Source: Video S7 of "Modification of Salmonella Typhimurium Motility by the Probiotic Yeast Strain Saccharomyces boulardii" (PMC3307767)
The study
The authors infect human colonic T84 cells with Salmonella enterica serovar Typhimurium, film the swimming bacteria, track individual bacteria by hand (MTrackJ in ImageJ) for speed and track straightness, and separately measure invasion. They compare bacteria alone, with yeast, or with beads.

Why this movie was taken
It is the bead condition. Beads 6.4 µm in diameter, chosen to be similar in size to a yeast cell, replace the yeast and are added during infection. The bacteria are the wild-type strain SL1344, grown without shaking to preserve flagella; the T84 cells are sub-confluent and exponentially growing. Companion movies show bacteria alone and bacteria with yeast. Single-panel phase contrast, 40× objective, no fluorescent marker; bacteria are much smaller than the beads (mean measured areas 3.4 and 29.9 µm²). Recorded after 30 min of infection at 37°C. Frame interval is not given exactly (stated as below 0.1 s); 191 frames, no clock. Scale bar 10 µm.

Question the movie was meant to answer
How do the bacteria move, in speed and path shape, when yeast-sized beads are present?

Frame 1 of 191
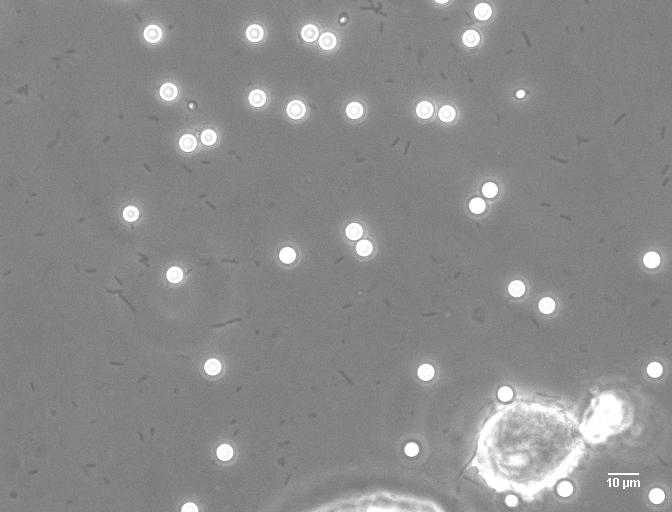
Salmonella Typhimurium swims by rotating several flagella, with motors driven by the proton gradient across its inner membrane. In related enteric bacteria, and probably here, counterclockwise rotation bundles the filaments for a run, while switching to clockwise loosens the bundle and the cell tumbles to a new heading. Close to a surface, drag on the body and flagella tends to bend runs into arcs and hold swimmers there, which in other work helps Salmonella find host cells. Once docked, it can inject type III effectors that make the epithelium ruffle and engulf it.

Here, 30 min into infection, dozens of rods, mostly 2-5 µm long, are scattered through the medium, some sharp and others blurred, so they occupy different depths. A jointed rod of about 10 µm is probably a dividing cell or an end-to-end pair. The T84 cells are sparse: one large rounded cell with a smaller refractile neighbour, and part of another at the edge. The beads, single or paired, are mostly free of bacteria, though a few rest against the large T84 cell. They match yeast in size but lack its living, sugar-rich wall, so they test whether obstacles alone alter speed or path. One frame cannot yet tell swimmers from attached or drifting bacteria.

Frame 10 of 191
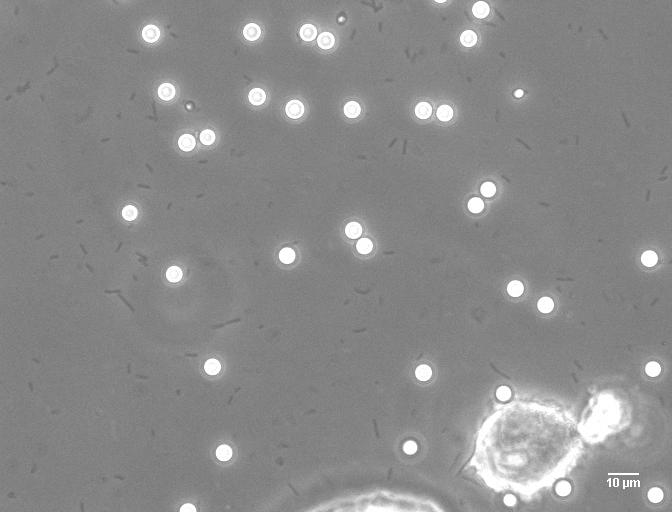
The population now separates into swimmers and stationary cells: in nine frame intervals, under about a second, roughly half of the resolved rods have moved several micrometres in different directions. A shared current cannot explain that, so flagellar propulsion must; the beads shift by less than about 1 µm. One long rod slides along the edge of the large T84 cell and past the bead resting there, then comes clear without docking. Another heads toward the small neighbour of that cell at about 2.3 µm per frame. With the interval below 0.1 s, that suggests at least 20 µm/s, typical of flagellated Salmonella.

The other half barely travel, including the V-shaped pair, the 10 µm jointed rod and two side-by-side rods, which probably adhere or have inactive motors. One rod in open medium, however, swings about one fixed pole through most of a turn. That is how a cell tethered by a flagellum behaves while its motor keeps turning, so some stationary cells are still powered. Beads so far collect no bacteria, and the T84 outline is unchanged, as expected, since ruffling takes minutes.

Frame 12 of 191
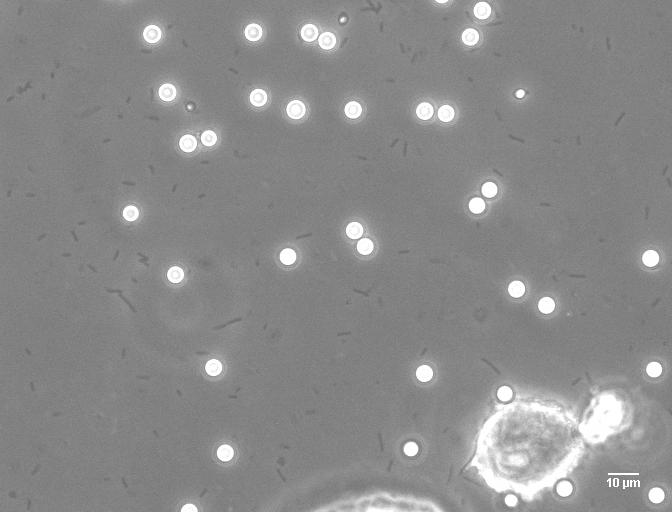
Several Salmonella keep running steadily, which probably means their flagellar bundles stay intact, since a tumble would interrupt the advance. One rod above a single bead moves in two nearly equal steps of about 2.5 µm per frame with almost no change of heading, implying at least about 25 µm/s. Another, partly hidden at a bead's edge, emerges and moves about 4 µm away along its own axis. This shows that a swimmer close to the bead, or above or below it, need not be held there; whether they touched is unclear. A third also pulls clear of a bead pair, so the beads still look like passive obstacles.

By contrast, a curved rod or joined pair in open medium opens into a shallow kink but barely travels. It may be tethered, dividing or tumbling. The jointed rod and V-shaped pair remain in place, supporting adhesion or stalled motors. The small rightward shift of the beads is shared by anchored structures, so it is mostly field drift, not flow.

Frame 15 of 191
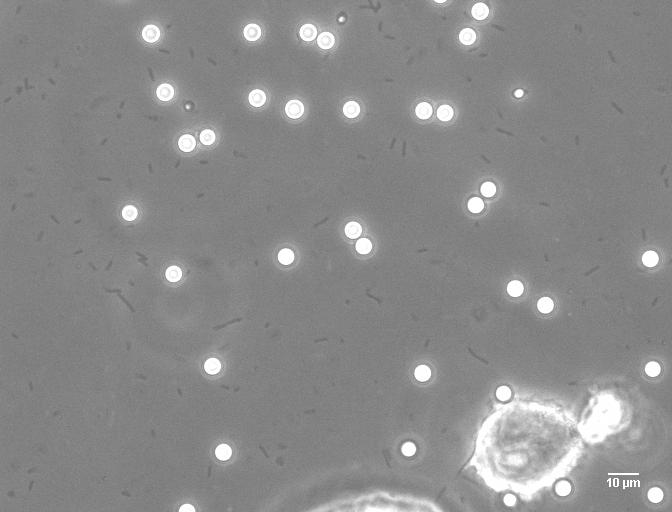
The swimmers now show different ways of moving, although all share the same bead-strewn medium. One long Salmonella swims between a single bead and a bead pair, covering about 7 µm in three intervals (at least 20 µm/s). Its heading bends gradually and it neither stops nor sticks to either obstacle. That smooth curve suggests an intact flagellar bundle, perhaps with surface drag, but the bead could also have nudged it.

In open medium well away from any bead, another rod swings through roughly 90° in under 0.3 s while moving only 3-4 µm. A tumble or a tight arc would both fit, so sharp turns do not require a bead. The kinked rod or joined pair advances about 3 µm, weakening my earlier suggestion that it was tethered. Its changing outline is probably a bent body rolling against its flagella.

A roughly 7 µm rod near the large T84 cell moves about 5 µm away, so being close does not guarantee docking. The V-shaped pair and jointed rod still do not swim.

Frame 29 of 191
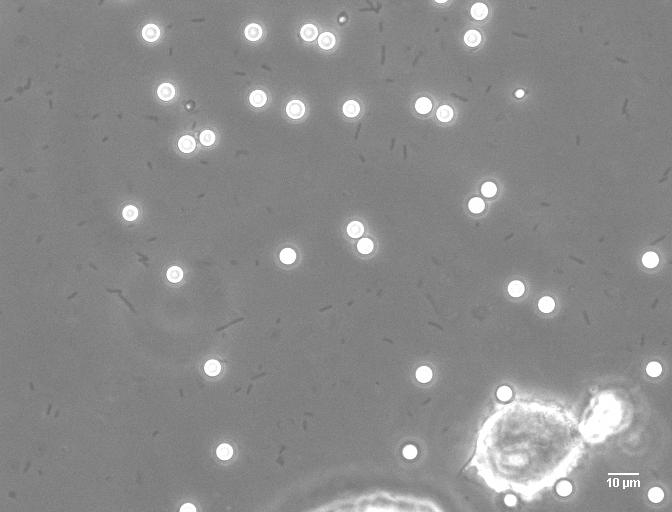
The long Salmonella that earlier passed between the single bead and the bead pair keeps running, covering about 32 µm in 14 intervals (at least 23 µm/s). It never visibly pauses as its heading bends by roughly 40° and it nears another bead. Much of this arc lies in open medium, so a sustained flagellar bundle with surface drag or slight body asymmetry explains the curve better than a bead nudge. Whether that next bead deflects it is not yet known.

The kinked rod or pair is clearly a swimmer: it travels about 7 µm in five intervals, slower than the long rod, perhaps because its shape adds drag. The two side-by-side rods, V-shaped pair and jointed rod hardly move, as expected if they adhere.

Two beads shift by about 1.5 µm without their neighbours, so field drift no longer explains all bead motion. Brownian motion, or pushes from swimmers, could contribute; no collision is clear. The large T84 cell is unchanged.

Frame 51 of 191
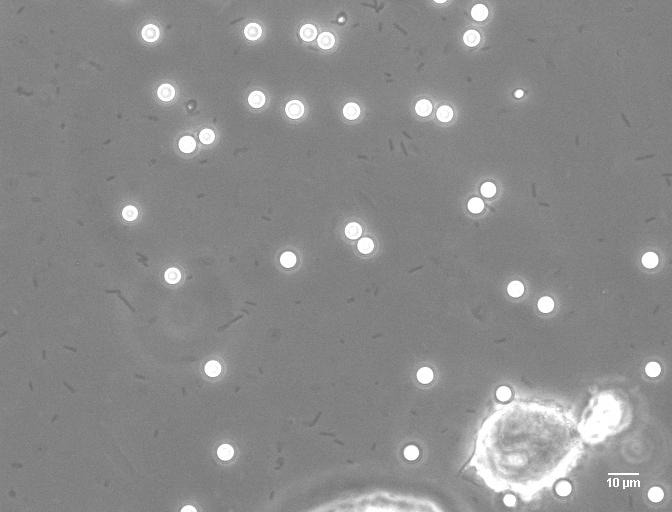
The Salmonella population is still split between sustained swimmers and non-travelling cells, and the swimmers keep leaving the beads. In under 2.2 s, most motile rods change places, while the V-shaped pair, the jointed rod and several short rods keep their positions. The rod that lay just below one bead, and another at the edge of a bead farther out, are both gone from those spots, so neither was captured. A small rod beside a different bead was already there when the movie began, so it is probably attached or non-motile rather than a swimmer in passing.

The two side-by-side rods remain in place, one tilting slightly as a third appears at their end. Tilting without travel fits attachment at one point, though buffeting by the newcomer is possible.

Several beads shift about 1 µm in differing directions. Thermal motion should move beads this size by roughly 0.5-1 µm over this time, so bacterial pushes are not needed. The large T84 cell shows no new ruffle.

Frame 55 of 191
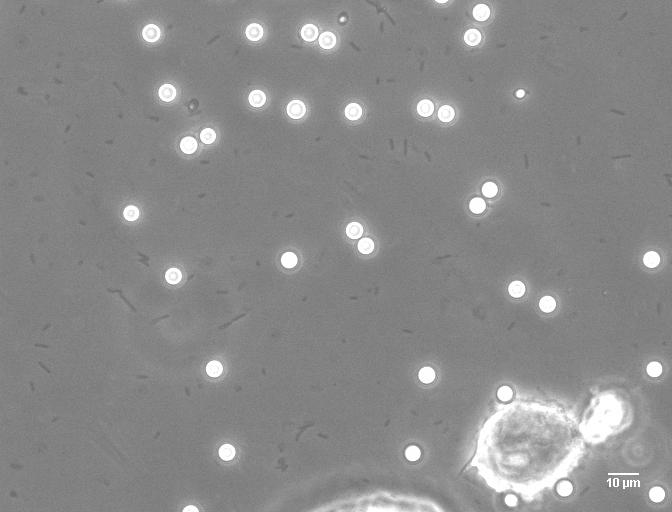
Individual Salmonella differ in how smoothly they swim, even over these four intervals (under 0.4 s). Below the separated bead pair, a short rod advances about 5.5 µm (at least 14 µm/s) while its body alternates between flatter and steeper angles. Its net heading persists, so this is probably wobble rather than repeated tumbling: the body counter-rotates against a flagellar bundle pushing off its long axis. The frame rate is too slow to measure the wobble. To the lower right of the central bead pair, another rod stays aligned with its path and covers about 9 µm (at least 22 µm/s), bending only gently.

The newcomer beside the two side-by-side rods appears to leave, moving about 9 µm away, and the tilted rod returns nearly upright. This favours a flexible attachment disturbed in passing, though spontaneous pivoting remains possible.

The small rod beside a bead has not left, making a fleeting encounter less likely, but it could be stuck to the bead, stuck to the substrate or simply non-motile. The T84 outline is unchanged.

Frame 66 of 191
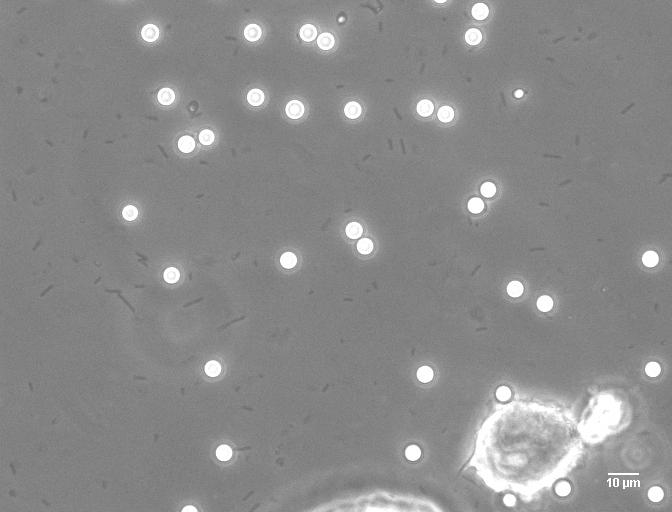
A swimmer pushes a bead aside and swims on. A rod approaches the single bead up and to the left of the separated bead pair, its tip reaches the rim, and over the next two or three intervals the bead moves about 1 µm away from that side. By the end the rod is emerging from the opposite rim. Nearby beads do not share this displacement, and it exceeds the roughly 0.3 µm expected from thermal motion in that time. Flagellar thrust, typically about half a piconewton, could move a bead this fast, and since the shift starts at contact, a push is the likeliest cause.

Elsewhere a rod has swum up to another bead and now lies end-on against it, the bead having so far moved less than 1 µm.

In open medium another Salmonella runs almost straight for about 22 µm in 11 intervals (at least 20 µm/s), presumably on a stable bundle. So this bead density still leaves room for long, fast runs.

The small rod beside its bead stays there, supporting attachment or immobility. The V-shaped pair, jointed rod and side-by-side rods also persist, and the T84 outline is unchanged.

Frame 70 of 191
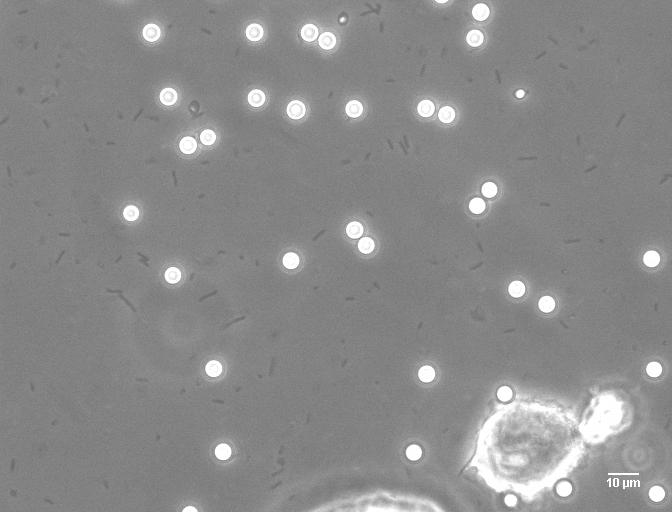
Salmonella again meet beads and pass them rather than accumulating. The rod that met a bead end-on keeps its tip at the rim for several intervals, swings its body and slips beneath the bead's lower edge. That bead shifts about 0.8 µm away from the rod's side, while the others share a small drift the opposite way. Thermal motion would give roughly 0.3 µm, so a flagellar push during this contact is plausible. The rod that crossed the bead above the left-hand bead pair runs off into open medium at full speed, so moving a bead did not end its run.

Below that pair, another Salmonella covers about 9 µm (at least 23 µm/s) as its heading swings smoothly away from the beads, fitting a curved run on an intact bundle. A rod by the central pair goes only about 4 µm while its body angle changes, perhaps from wobble or poor bundling.

The V-shaped pair and jointed rod stay put, and the T84 outline is unchanged.

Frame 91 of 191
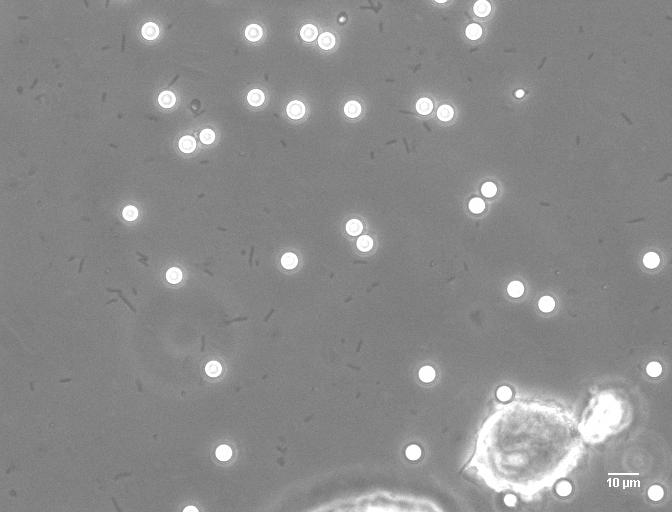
Salmonella can run past a bead at full speed. The rod that started below the left-hand bead pair covers about 53 µm in 21 intervals (at least 25 µm/s), roughly 2-2.5 µm per frame. It passes within about 2 µm of a bead's rim without slowing or clearly turning, and the bead barely responds. Such steadiness suggests a flagellar bundle that stayed intact and only weak hydrodynamic coupling to the bead.

A longer rod in open medium manages only about 19 µm (at least 9 µm/s) while its body swings from shallow to near-vertical. With no bead in its way, uneven bundling or a bent body probably limits it.

Near the top right, one bead of a loose pair shifts almost 3 µm within eight intervals, then swings partly back, while its partner moves about 1 µm. This exceeds the roughly 0.4 µm expected thermally, so a swimmer's push is plausible, though none is resolved in contact.

The shorter of the two side-by-side rods pivots through nearly 90°, from steep to shallow, without leaving, and the jointed rod also turns by some 15° in place. Turning without travel fits attachment at one point. The V-shaped pair and T84 outline are unchanged.

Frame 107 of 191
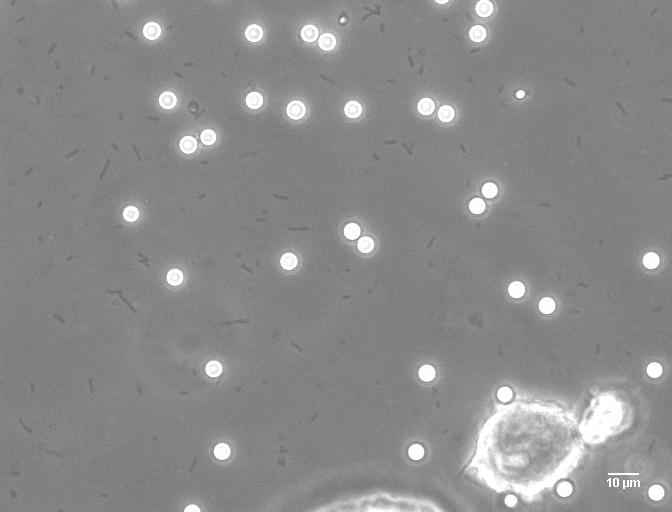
One long Salmonella, about 7 µm, keeps swimming slowly and briefly has company. It swings from near-vertical to near-horizontal while travelling about 18 µm in 16 intervals (at least 11 µm/s), rocking as it passes above a single bead toward the central pair. A shorter rod draws alongside for several intervals, so the two look paired, then departs in nearly the opposite direction. They were therefore two independent swimmers passing close together, and the long rod's pace did not depend on its neighbour. The short rod turns back with little change in body angle, perhaps a reversal or tumble, though a second cell is possible.

The two side-by-side rods remain beneath the upper bead row, turning slightly in place, which still fits attachment.

The upper bead of the central pair shifts about 1.4 µm, mostly within five intervals, loses its inner ring and stays that way. It has probably changed height, rolling over its partner. A rod lay by the pair at the start, so a push is plausible, but no contact is resolved. The rods at the rims of two upper beads have left, again without capture.

The V-shaped pair and T84 outline are unchanged.

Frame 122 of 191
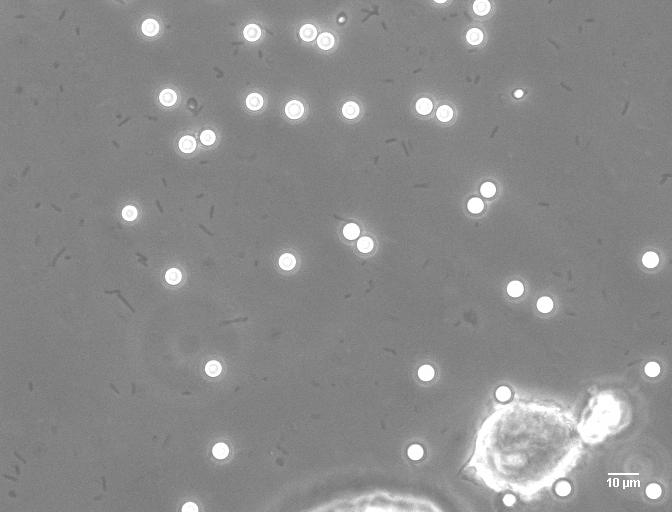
The fastest Salmonella hold nearly constant speed for over a second, so their flagellar bundles probably stay intact. One swims out from below the left-hand bead pair, covering about 33 µm in 15 intervals as its heading bends by roughly 30°. Another covers about 35 µm in the opposite direction. Both advance 2.2-2.3 µm per frame (at least 22 µm/s). They pass within about 5 µm of each other without slowing or sharply turning, so such neighbours barely disturb a run, although they may be at different depths.

A longer rod moves only about 13 µm (at least 8-9 µm/s) toward the central bead pair, its body rocking well before arrival. Wobble or poor bundling therefore probably limits it, not the bead. It now reaches the upper bead's rim, which has not noticeably moved; docking cannot yet be distinguished from passing.

The upper-right loose pair separates by about 1.5 µm, gradually enough that thermal motion could suffice. The jointed rod, V-shaped pair and T84 outline are unchanged.

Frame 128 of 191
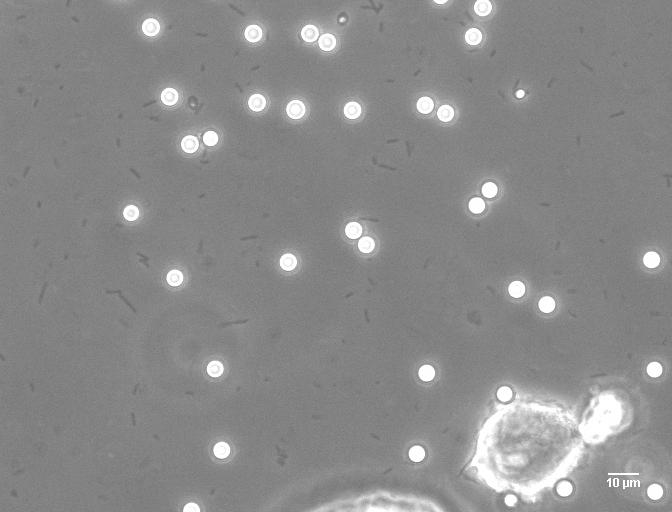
Two Salmonella meet and separate without either run ending. Below the left-hand bead pair, the head of one rod reaches the tail end of another, so they briefly form a V two intervals in, and then they part. One covers about 14 µm in six intervals (at least 23 µm/s) while its heading bends smoothly by roughly 45°. The other continues about 10 µm on a gently curving path. Neither stops, so both flagellar bundles probably stay intact. Contact or flow coupling could have started the bend, but surface drag alone would also fit, and they may lie at different depths.

The rocking rod at the upper bead of the central pair now appears on that bead's far side, about 9 µm on. If it is the same cell, it was passing, not docking, and the bead barely yields.

The right bead of the left-hand pair loses its inner ring, probably a small height change; no pushing rod is resolved. The V-shaped pair, jointed rod and T84 outline are unchanged.

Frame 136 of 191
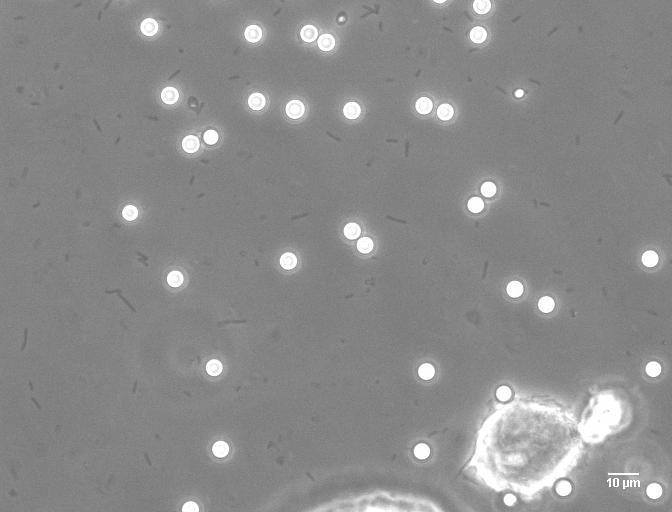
A swimming Salmonella pushes a bead on meeting it. A rod about 10 µm from the bead left of the large T84 cell swims straight at it and reaches its rim within two or three intervals. The bead then moves about 1.9 µm relative to the field, roughly along the rod's heading and mostly over four intervals, and slows; a rod emerges from the far rim just afterwards. That exceeds the roughly 0.4 µm expected thermally, and the drag it implies, some 0.2-0.4 pN, is within one bacterium's thrust. Movement that starts at contact makes a push the likeliest cause, although a second rod also reaches the bead late on. The lower bead of the upper-right loose pair moves a similar distance more gradually, with no clear pusher.

The rocking rod leaves the central pair by another 8 µm (at least 10 µm/s). It keeps its earlier slow pace, so its own propulsion, not the bead, still seems limiting.

The V-shaped pair, jointed rod and T84 outline are unchanged.

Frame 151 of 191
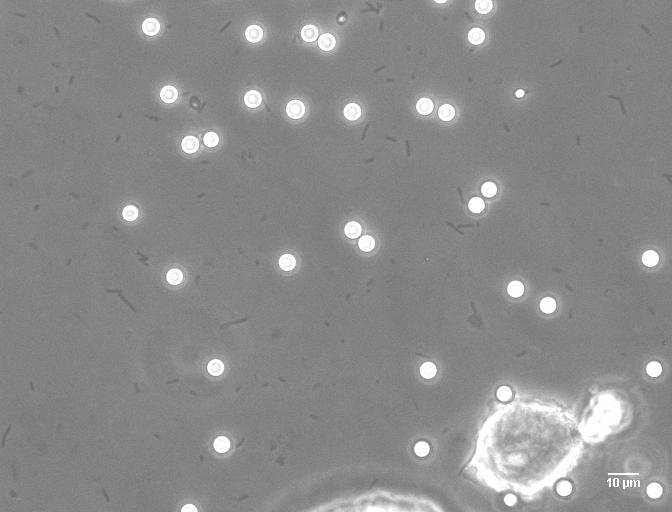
Salmonella's fastest runs continue on long, smooth arcs. One rod left of the central bead pair covers about 34 µm in 15 intervals, at a nearly constant 2.2-2.5 µm per frame (at least 22 µm/s). Its body turns with its path from near-horizontal to near-vertical while it is still in open medium, only later nearing a bead. It is the rod that came through the V-shaped encounter below the left-hand pair, still without a tumble. This gradual turn fits an intact flagellar bundle with surface drag better than tumbling or bead deflection.

A bead in the upper row moves about 1.3 µm after barely moving before. A swimmer skirts the neighbouring bead, turns sharply in the gap and meets this bead end-on, and the bead starts moving along the rod's heading in the next interval. The rod stays against the rim for the last three intervals, so a flagellar push is the likeliest cause. A lower-left bead also shifts over 1 µm, with a rod now beside it, but the cause is less clear.

The jointed rod pivots by roughly 15-20° without travelling, probably tethered or turning thermally. The V-shaped pair and T84 outline are unchanged.

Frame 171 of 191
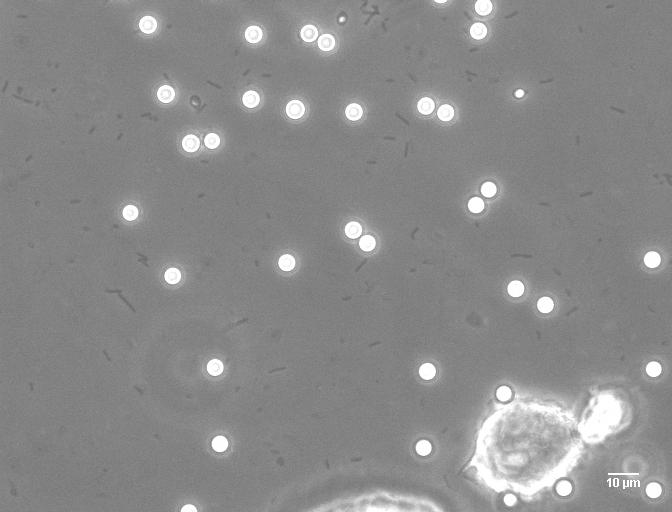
Two Salmonella that meet in open medium, beyond the nearest bead pair, separate and keep swimming, so crowding again fails to end a run. At the start they form a V; within seven intervals they have parted in roughly opposite directions. The shorter one covers about 19 µm in 10 intervals (at least 18 µm/s). The longer one, about 6 µm, manages only about 23 µm in 20 (at least 11 µm/s), its body rocking while its path gently bends. It is the slow rocking rod that left the central pair, and it keeps that pace far from beads, which favours wobble, body length or poor bundling as its limit.

The lower bead of the upper-right loose pair jumps about 1.5 µm toward its partner, mostly in the last three intervals. A swimmer comes up from below and reaches its rim just before the jump, so a flagellar push is plausible. The small rod that now lies behind the bead was there much earlier and has not moved, so it is probably attached and not the pusher.

The rods that lay beside the upper-row and lower-left beads have gone, fitting brief encounters rather than adhesion. The V-shaped pair, jointed rod and T84 outline are unchanged.

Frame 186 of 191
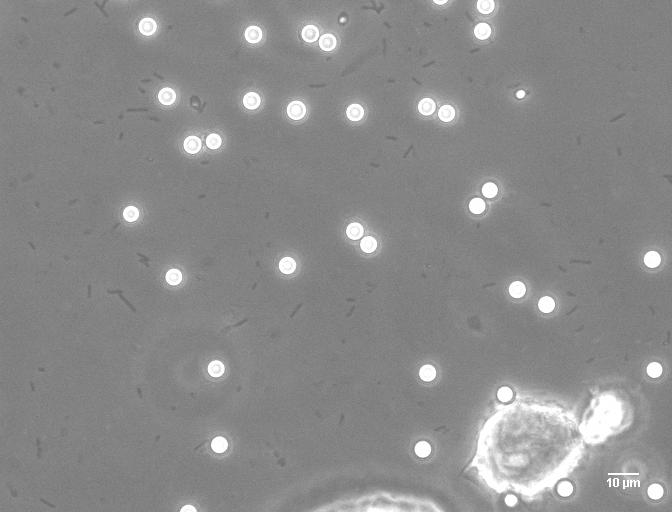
Swimming Salmonella again pass beads without being captured. One rod runs above the middle of the upper bead row, covering about 15 µm in the last seven intervals (at least 21 µm/s) on a nearly straight path. It clears one bead's rim by about 3 µm; neither its heading nor the bead changes clearly, which again suggests an intact flagellar bundle and weak flow coupling. Another, probably the rod that began beneath the central pair, moves about 25 µm away while its body swings from steep to shallow and back. It averages at least 17 µm/s, so a wobbling cell need not be very slow.

The lower bead of the upper-right loose pair first swings back about 1 µm, then moves over 2 µm the other way, more than the roughly 0.4 µm expected thermally. During the first swing a swimmer lies at the rim on the side the bead moves away from, so a push is plausible; a second rod reaches its lower side later. The small resident rod a few micrometres below stays throughout, so it is probably immobile and not the cause.

The V-shaped pair, jointed rod and T84 outline are unchanged.

